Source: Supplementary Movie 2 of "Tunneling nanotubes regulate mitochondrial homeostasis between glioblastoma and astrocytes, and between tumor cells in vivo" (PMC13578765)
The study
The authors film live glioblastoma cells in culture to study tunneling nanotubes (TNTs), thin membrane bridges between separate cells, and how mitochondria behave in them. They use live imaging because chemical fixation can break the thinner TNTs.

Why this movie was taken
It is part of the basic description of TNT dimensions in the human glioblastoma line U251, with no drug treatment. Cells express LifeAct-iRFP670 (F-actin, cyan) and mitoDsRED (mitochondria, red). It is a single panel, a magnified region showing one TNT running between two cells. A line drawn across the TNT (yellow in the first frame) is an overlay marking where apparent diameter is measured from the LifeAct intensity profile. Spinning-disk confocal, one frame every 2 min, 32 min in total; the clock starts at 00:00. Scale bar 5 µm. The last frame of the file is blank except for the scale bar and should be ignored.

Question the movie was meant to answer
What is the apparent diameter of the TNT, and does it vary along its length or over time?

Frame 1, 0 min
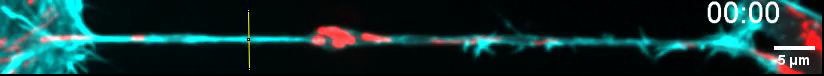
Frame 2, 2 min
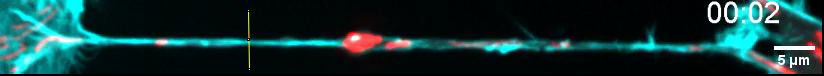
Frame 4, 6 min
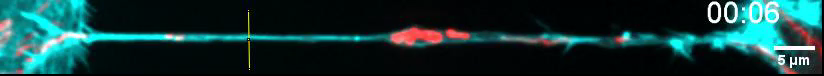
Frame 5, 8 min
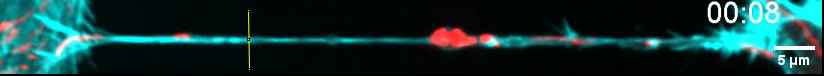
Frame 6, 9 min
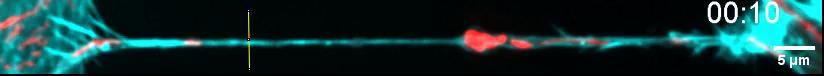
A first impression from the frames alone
The tube's contents stretch along its length, then recompress when the large cargo stalls. Seen: on the clock, the gap between the small proximal mitochondrion and the rear of the large cluster grows from about 21 µm at 0 min to about 42 µm at 24 min. It then shrinks to about 37 µm by 32 min. The tube itself stays about the same length and stays straight. The actin knob between them moves at an intermediate or cluster-like pace before 24 min. The stretch behind the cluster becomes dimmer and patchy while the gap grows, and LifeAct brightens behind the stalled rear knot while the gap shrinks. Inference: the actin core may behave as a deformable conveyor that is diluted by pulling from the second cell and compacted when the knot stops. That would explain the brightness changes without local assembly, and would make apparent actin width depend on strain as well as on cargo. Alternatives are new actin assembly along the tube and independent motor speeds.

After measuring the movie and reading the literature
In one bridge, actin drifts with mitochondria
In one filmed bridge between two tumour cells, actin between a small mitochondrion and an actin bump moved along with them as they spread apart and it dimmed, but a control shows that this dimming does not prove stretching, and later brightening near the stalled cargo is more than re-squeezing would give.

The tests that limit this finding come first. Stretching needs material marks, conserved actin between them and not between arbitrary points, and a second tube. The middle test came out weak and the repeat failed. Arbitrary boundaries at 0.7-0.8 of the gap conserve LifeAct as well as the knob does. In Movie 1, once mitochondria are masked, actin fits a static pattern as well as a moving one. In Movie 8 the apparent actin shift does not grow steadily with time. So this is one tube, with no repeat.

The first reader's description holds. A small mitochondrion and the rear of the large cluster separate from 21 to 41 µm and then approach to 37 µm; a faint actin knob keeps 0.61-0.64 of the gap from 6 to 18 min.

What is best supported is motion of actin itself. In the proximal segment, LifeAct speckles match the next frame when shifted as the markers predict (r 0.36, positive in 15 of 16 intervals) and not when held still (-0.06); shuffled frames reach at most 0.06. A rigid shift fits equally well, so speckles show flow and not strain. Nearer the cluster the match is marginal.

Dimming is compatible with stretching but does not prove it. Between mitochondrion and knob, length rises 1.8-fold, density halves and the total varies by 6%. The exponent is -0.99 over all frames but -0.72 to -0.79 in subsets, and neighbouring segments are not conserved. Turnover, or a carried-in actin gradient, remains possible.

Recompression as stated is not supported. After 24 min the proximal segment neither shortens nor brightens. Only the last 10-14 µm shortens, and LifeAct there rises about 1.7-fold beyond compaction. Assembly, sliding and backflow cannot be told apart.

The source paper uses this movie for apparent diameter and reads mitochondrial MSD slopes above 1 as active transport. Its Fig. 1E could not be viewed. I found no actin tracking in the passages read. The nearest known result is F-actin flow of 0.26 µm/min in HEK293 nanotubes, uniform along the tube. What is left as new is one cargo-bearing tube in which mitochondria and nearby actin move alike while their spacing grows. Whether the core stretches, and what pulls it, is untested. Photoactivated stripes on actin and membrane, imaged every few seconds with mitochondria, would decide.

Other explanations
1. Independent motors on a static track: disfavoured for M1 and knob by speckles, 15%; open for the cluster's extra speed, 40%.
2. Dimming by an actin gradient carried in, turnover, focus or bleaching, with length rising in parallel. For: arbitrary boundaries give similar scaling. Against: M1-K density flat when length is flat after 24 min; distal LifeAct rises then. 40%.
3. Drift: landmark tests were inconclusive; it cannot change gaps. 5% for gap change; could contribute to shared speckle shift, though M1, K and C move by different amounts.
4. Local assembly, sliding or backflow for late brightening. For: 1.7-fold gain; smaller gain at the 12-14 min pause; density against cluster speed rho -0.68, p 0.01 from 6 min, but -0.49, p 0.055 over all frames. 75% jointly; not separable.
5. Several inner tubes sliding past one another; paper reports bundles. Not resolved.

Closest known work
Nearest: PMC9551289 (opened): bleached LifeAct marks move 0.26 µm/min in HEK293 TNTs, same at middle and end. Actin flow in TNTs is therefore known. Left as new: in one TNT, mitochondria and actin moving alike (about 0.7 µm/min at M1, 1.5 at cluster before 24 min) with growing spacing.
PMC5544698 (opened): docked mitochondria and microtubules advance in bulk in axons; same logic, other structure.
PMC13578904 (opened): retracting actin in pulled nanotubes has a velocity gradient and local build-ups; no cargo, one cell.
PMC10711657 (opened): retrograde flow in pulled nanotubes.
PMC7759381 (abstract only): organelles and F-actin co-move in frog egg extract.
PMC6334941 (abstract only): theory of solids in membrane tubes.

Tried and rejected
Knob-specific conservation: fails the boundary control. Whole-tube recompression: only the last 10-14 µm shortens. Conservation over M1-C and M2-M1: fails. Strain from speckles: not shown. Movie 1 repeat, which I first took from the kymograph: withdrawn after masking mitochondria; its density-spacing range is also too small. Movie 8: not a consistent flow. Step synchrony: K-C r 0.71 significant; M1-C 0.39 and M1-K 0.27 not. Drift test by landmarks inconclusive.

